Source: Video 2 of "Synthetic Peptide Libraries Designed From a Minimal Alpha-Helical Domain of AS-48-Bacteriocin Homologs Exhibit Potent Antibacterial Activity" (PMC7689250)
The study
The authors designed 25-amino-acid peptides from enterocin AS-48 and related sequences in other bacteria, screened them on several bacterial species, and examined how selected peptides act on bacterial cells.

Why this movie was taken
It belongs to a live-imaging set in which E. coli BL21 expressing GFP (green) were incubated with one peptide at 16 µM. GFP marks the bacteria, and its signal was used as a readout of membrane integrity. The file has no descriptive caption, so the peptide is uncertain: the set covers syn-xiamencin-2 (chosen as the negative control), syn-larvacin-39, syn-larvacin-27, syn-sordellicin-43 and syn-larvacin-43. If files follow the figure order this would be syn-larvacin-39, but that is not confirmed. Single panel, GFP channel, inverted microscope, 37°C. One image every 10 min for 8 h (printed clock 0 to 480 min; 49 frames). Scale bar 10 µm.

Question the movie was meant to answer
Does the GFP fluorescence of the bacteria change during incubation with the peptide, and if so, how and when?

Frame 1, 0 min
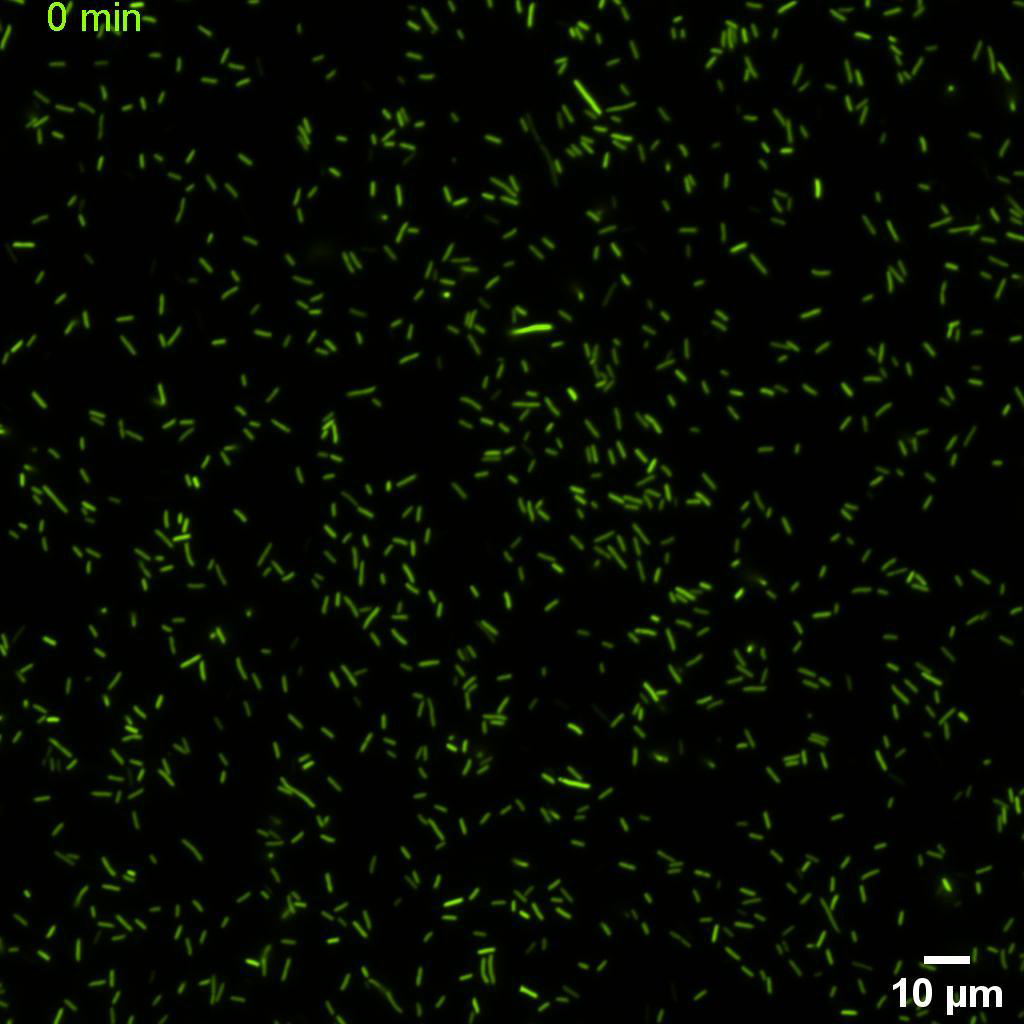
The E. coli cells are intact at the first time point: nearly all the hundreds of rods, mostly 2–4 µm long, are filled end to end with GFP, and the medium between them is dark. GFP is a soluble protein of about 27 kDa, so a cell retains it only while its inner membrane and wall have no large breach. Outside that membrane lie the thin peptidoglycan and an outer membrane whose lipopolysaccharide, bridged by divalent cations, hinders many peptides.

The added peptide derives from a helical domain of AS-48-like bacteriocins. Cationic amphipathic helices of this kind typically bind anionic lipids and disturb the bilayer, and the movie tests whether this one does so here. Large lesions would let GFP escape, whereas ion-sized leaks could collapse the membrane potential yet leave GFP inside. Acidification of the cytoplasm or bleaching could also dim it, while growing cells could brighten or dilute it through synthesis and division.

The cells already differ: a few are much brighter, including filaments near 10 µm long that have probably elongated without dividing, and some are faint, perhaps from low expression, earlier damage or lying out of focus. This frame alone cannot show whether the peptide has begun to act.

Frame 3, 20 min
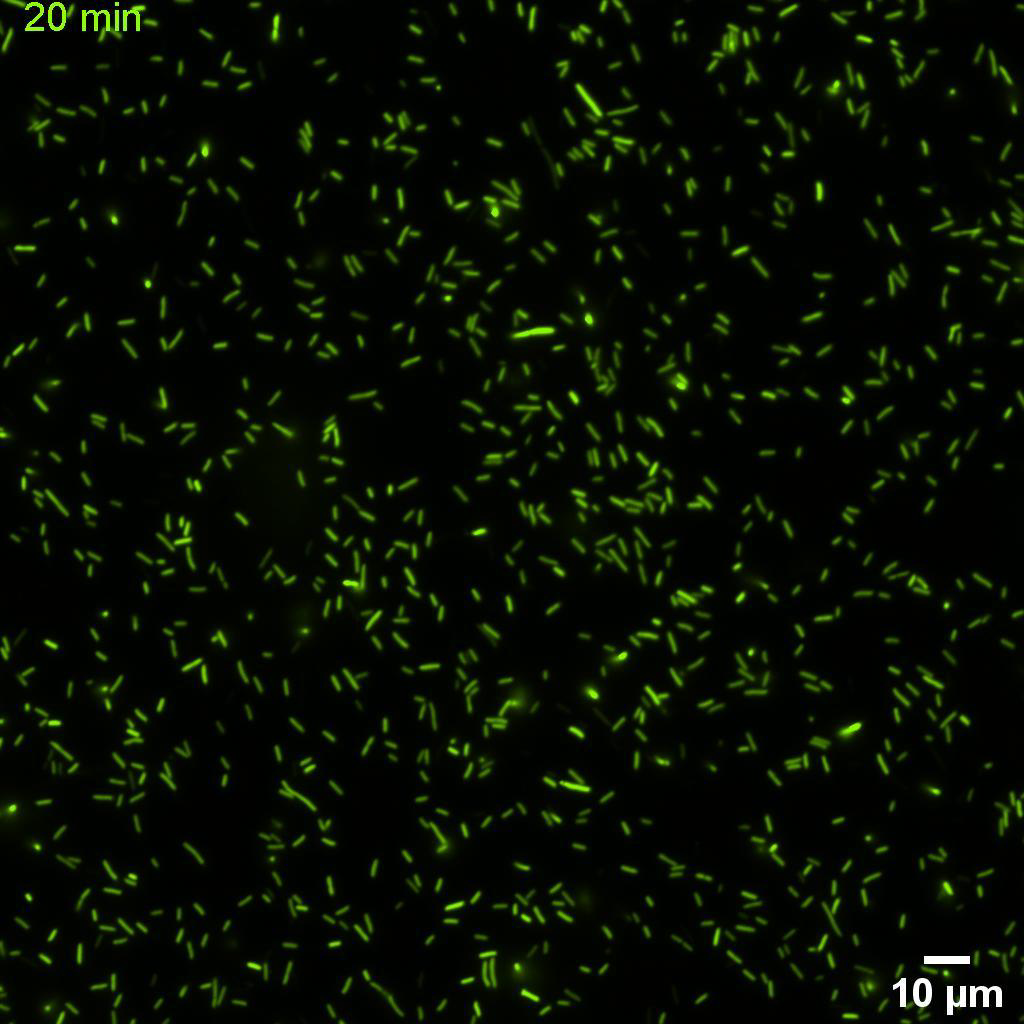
The E. coli population is holding its GFP through the first 20 min, so the peptide has not opened protein-sized breaches in most cells. Nearly every rod seen at the start is still in place and evenly filled to its poles, and the typical rod is about 13% brighter than at 0 min. Continued GFP synthesis and maturation could do this, but so could a shift in focus. Retained GFP does not exclude smaller lesions that pass only ions.

More than a dozen bright cells have joined them in previously empty spots, some by 10 min and more by 20 min, often compact with a blurred halo. These are probably bacteria settling from suspension and attaching by one pole, so the light path runs along the cell; the halo is more likely their out-of-focus part than escaping GFP, since they stay bright.

The settled rods keep their length to within about 1% and show no clear division. In rich medium at 37°C, E. coli can double in about 20 min, so growth here is slow or halted, whether from the medium, lag or the peptide.

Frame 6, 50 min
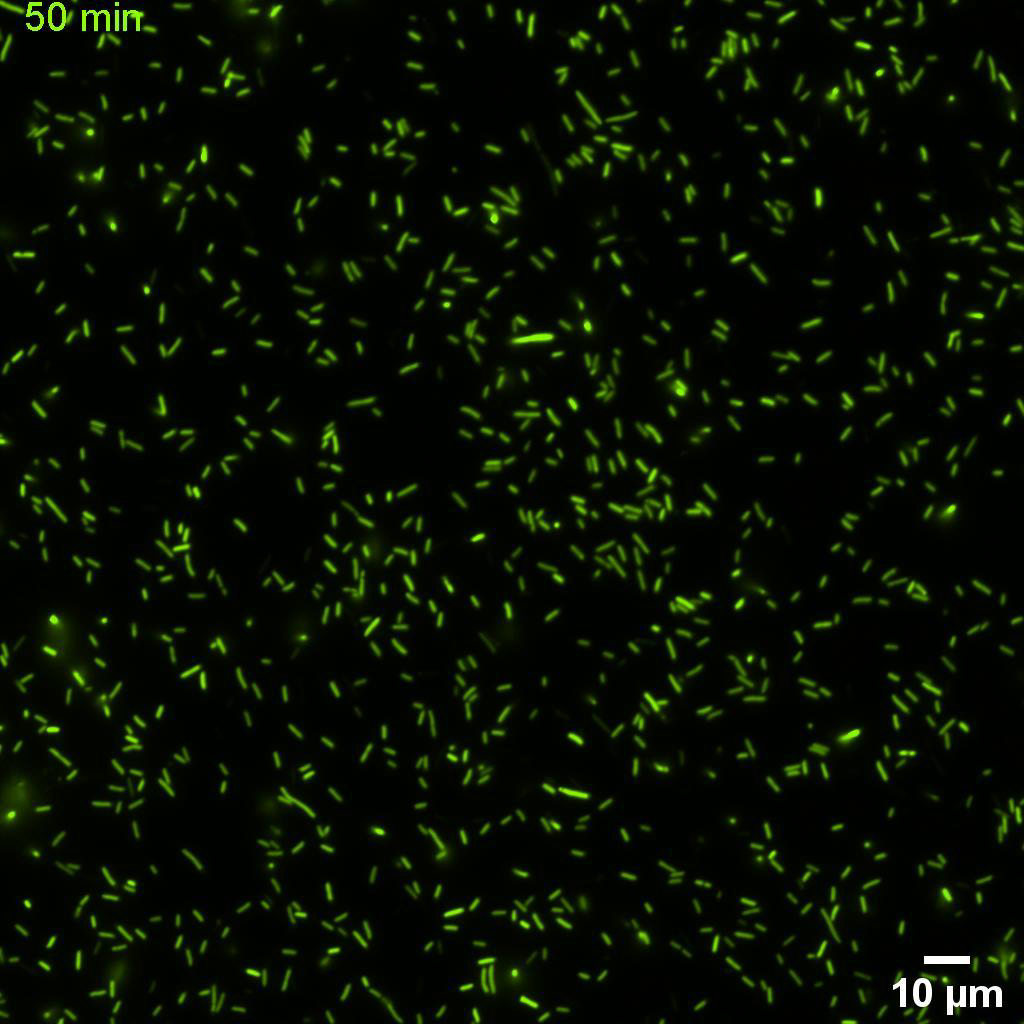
Most of the E. coli still hold their GFP at 50 min and have brightened further, to about a fifth above their level at 0 min, so GFP is not leaking across the population. Synthesis, maturation or focus could each raise the signal.

From about 40 min, however, individual cells lose GFP abruptly. Near the centre, one rod keeps its brightness through 40 min and is a rod-shaped remnant at about a third of its former signal by 50 min. A brighter haloed cell nearby fades to a weak trace over the same 10 min. A cell that stays in place while its GFP drops this fast has probably been breached. A large bright filament near the top loses about 40% of its signal between 40 and 50 min without vanishing, so its leak may be partial.

Other rods seem to disappear, but most leave a very faint mark where they lay, which suggests emptying in place more than clean detachment. Some haloed cells have faded or gone, so their staying bright no longer argues against leakage.

New bright cells still settle, and the attached rods show no clear growth or division. Without an untreated comparison, these few losses cannot be assigned to the peptide.

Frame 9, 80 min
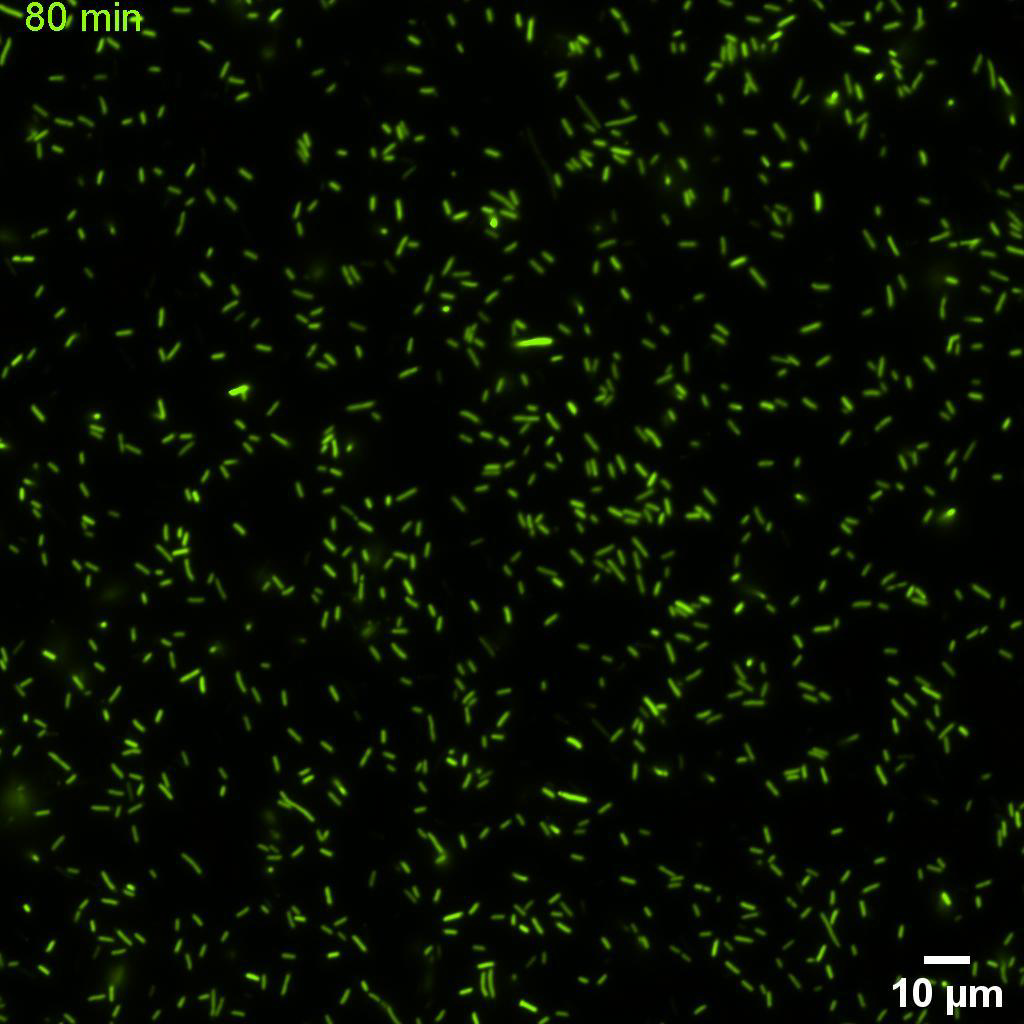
The E. coli population still keeps its GFP at 80 min, while more individual cells lose theirs abruptly. One bright rod near the centre holds its signal through 70 min and is a faint rod by 80 min. A bright cell toward the lower right drops to a similar remnant, mostly by 60 min. The bright filament near the top, already dimmed by 50 min, falls again between 60 and 70 min to about a fifth of its starting signal while keeping its place and outline. Two separate drops fit a breach that first leaked partially, or compartments that failed one after another; bleaching alone should dim neighbours together. The faint outlines suggest some envelope and trapped GFP remain.

Several conspicuous losses are in bright cells or filaments, which may be more fragile or simply easier to notice. Another rod becomes a diffuse patch by 70 min, from either lysis or partial detachment.

Many haloed cells seen at 50 min have disappeared, while a bright pair has settled left of centre by 80 min, so cell exchange continues. Most rods are a few per cent dimmer than at 50 min but still brighter than at the start, and growth and division remain undetectable. Failure is still sporadic, with no shared collapse.

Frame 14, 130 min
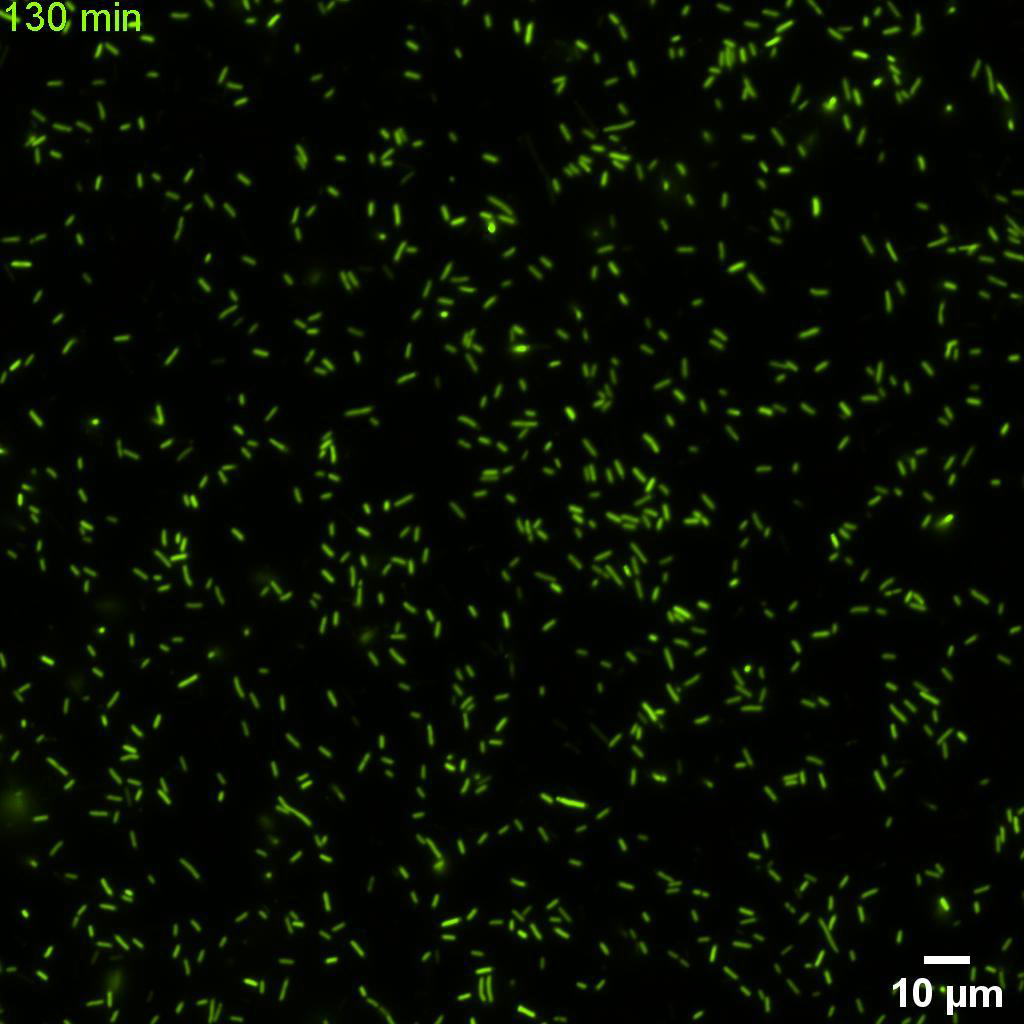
The E. coli population is still mostly intact at 130 min, with abrupt failures confined to single cells; the number of bright cells has fallen by less than a tenth. The clearest is the bright filament of about 9 µm near the centre: it stays bright along its length through 120 min, then by 130 min only a compact spot at one end remains bright, and the rest persists as a faint straight outline in its old position, at about a tenth of its former signal. Because that outline lies flat, most of the filament has probably been emptied in place, not swung up on one pole. The GFP kept at one end could sit in a compartment already sealed off by a septum, or in cytoplasm that has drawn back to that pole.

The bright pair left of centre, which had settled by 80 min, is gone by 120 min, and the ordinary rod it had covered is visible again with its GFP intact. These look like visitors that attached and left, so detachment does account for some losses.

Another bright filament in the lower half persists, so high GFP or length does not guarantee failure. Most rods are slightly dimmer than at 50 min though still above their starting level, and the GFP-filled part of the survivors is about 4% shorter than at 0 min, with no clear division.

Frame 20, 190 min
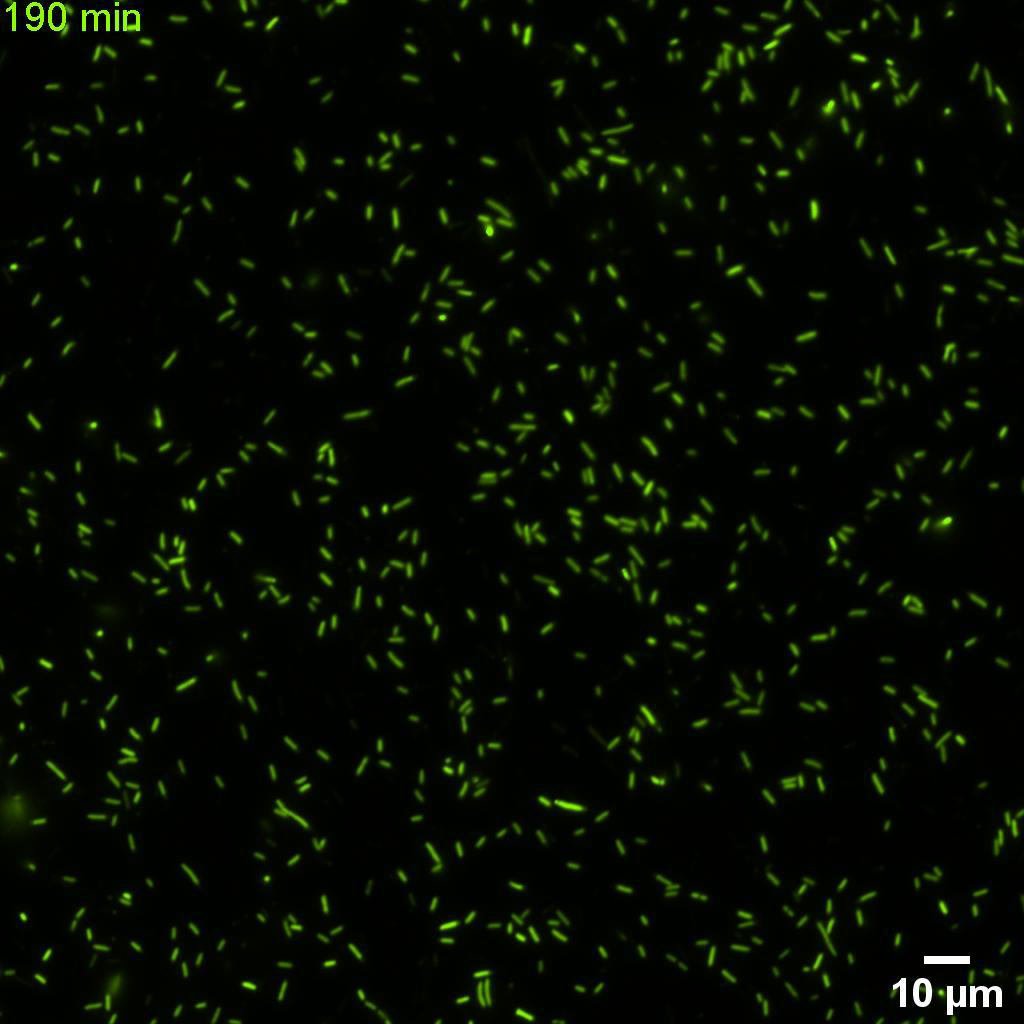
The E. coli population thins steadily between 130 and 190 min, losing about 13% of its bright rods, while most survivors keep GFP along their full length. Losses are scattered over the field, and a lost rod usually drops within one 10-min step to a few per cent of its former signal. Many of these rods look gone, yet most leave a very faint rod or one or two weak specks exactly where they lay. That fits emptying or lysis in place with some envelope left on the surface; a cell that tore free and left fragments behind is harder to exclude.

The compact bright end of the central filament is lost by 140 min, leaving a weak speck and the faint outline of the filament. Its last GFP-holding compartment has therefore probably failed too. A bright rod at the left edge takes the same course by 160 min: one end stays as a bright compact spot through 190 min, and a faint extension marks the rest of the old rod. GFP is probably confined to one end of a partly emptied cell, since a cell standing on its pole would not leave that extension.

The bright lower filament persists. The remaining rods are still no dimmer than at 0 min and show no clear growth or division. Protein-sized breaches are not shared across the population.

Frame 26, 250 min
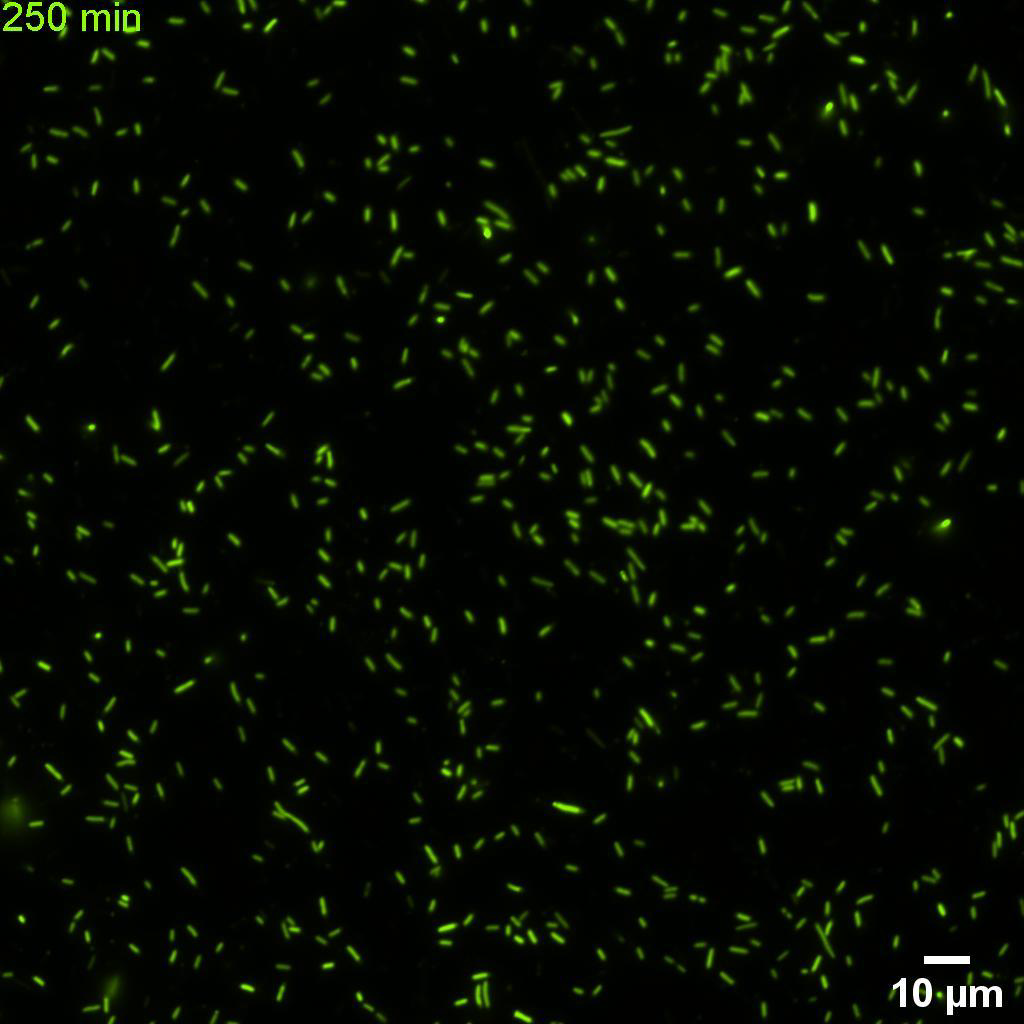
The E. coli population keeps thinning one cell at a time, while the survivors hold GFP from pole to pole at nearly unchanged brightness past four hours, about a tenth above where they began. In a compact ring of rods on the right, one member is lost between 220 and 230 min while two neighbours in a V keep their signal. A rod above it disappears between 200 and 210 min beside an intact bright cell, leaving only a weak speck. Touching cells meet nearly the same peptide concentration, so the difference must lie in the cells themselves, probably in envelope state or hold on the surface.

The left-edge cell shows what such a loss can leave: its bright compact end goes out between 210 and 220 min, and a faint rod of the original length stays in place. This supports stepwise emptying of one attached cell over a cell that stood on its pole and then let go. Most other losses also leave faint marks, so in-place leakage or lysis looks commoner than clean detachment.

Conspicuous new arrivals are not evident, so losses go unreplaced. The bright lower filament persists, and growth and division remain undetectable. Retained GFP shows that large breaches are absent in these cells, not that they remain energized or viable.

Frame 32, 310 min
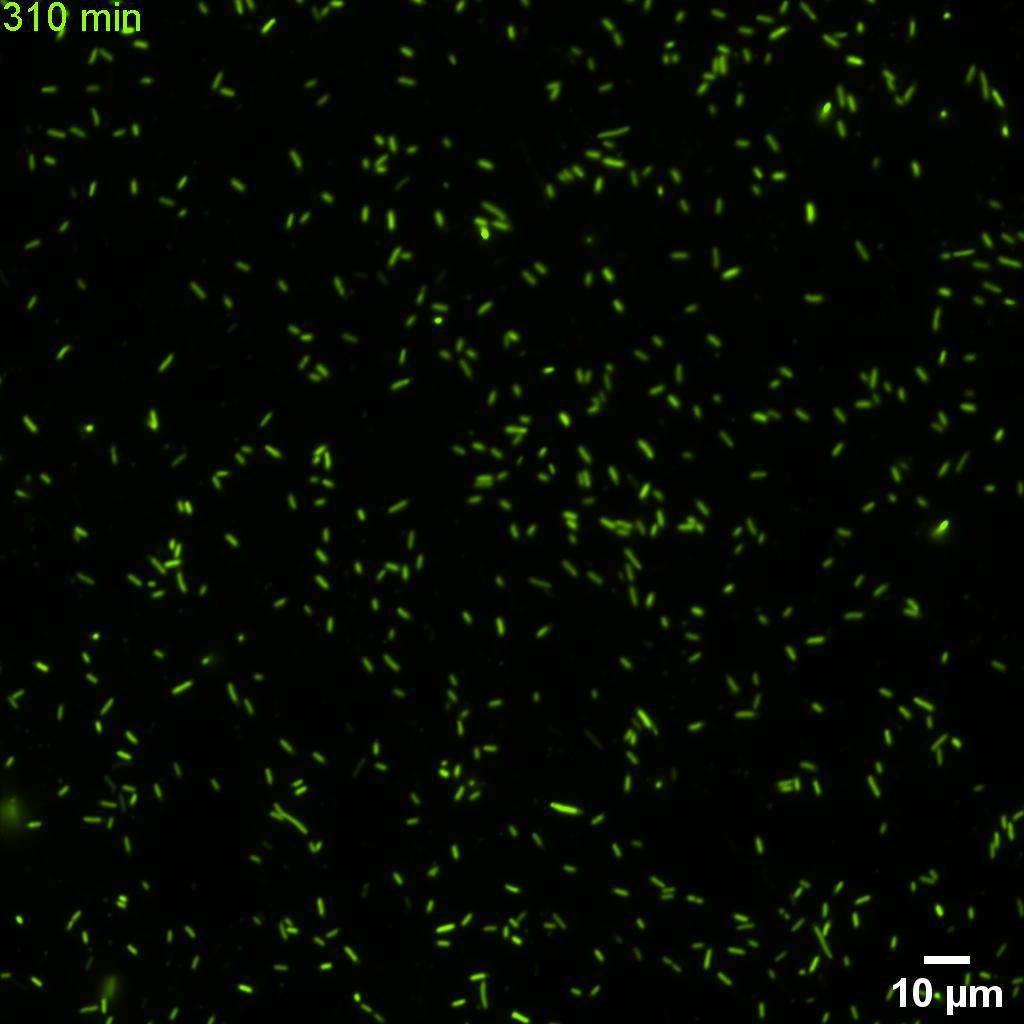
The E. coli population keeps thinning cell by cell, and the rods that remain still contain GFP to both poles at little-changed brightness, so five hours with the peptide have brought no shared membrane collapse. At the lower left, two bright rods vanish between 250 and 260 min with at most a weak speck left behind, and farther up one member of a V-shaped pair is lost by 280 min while its partner keeps its GFP. These could be detached or fully lysed cells.

Other cells plainly fail in place. In the lower left half, one rod holds its signal to about 300 min and is a faint rod by 310 min; in the small cluster farther left, two neighbours become weak rods one after the other, about 270–280 and 300 min. A rod in the dense central group does the same between 300 and 310 min. A fixed, rod-shaped remnant suggests protein-sized leakage from an envelope that keeps its shape, probably supported by peptidoglycan, so detachment cannot explain every loss. Fainter remnants mark most of the other lost cells as well.

The bright lower filament persists. New settling, growth and division are not evident, and without an untreated control the failures cannot be assigned to the peptide.

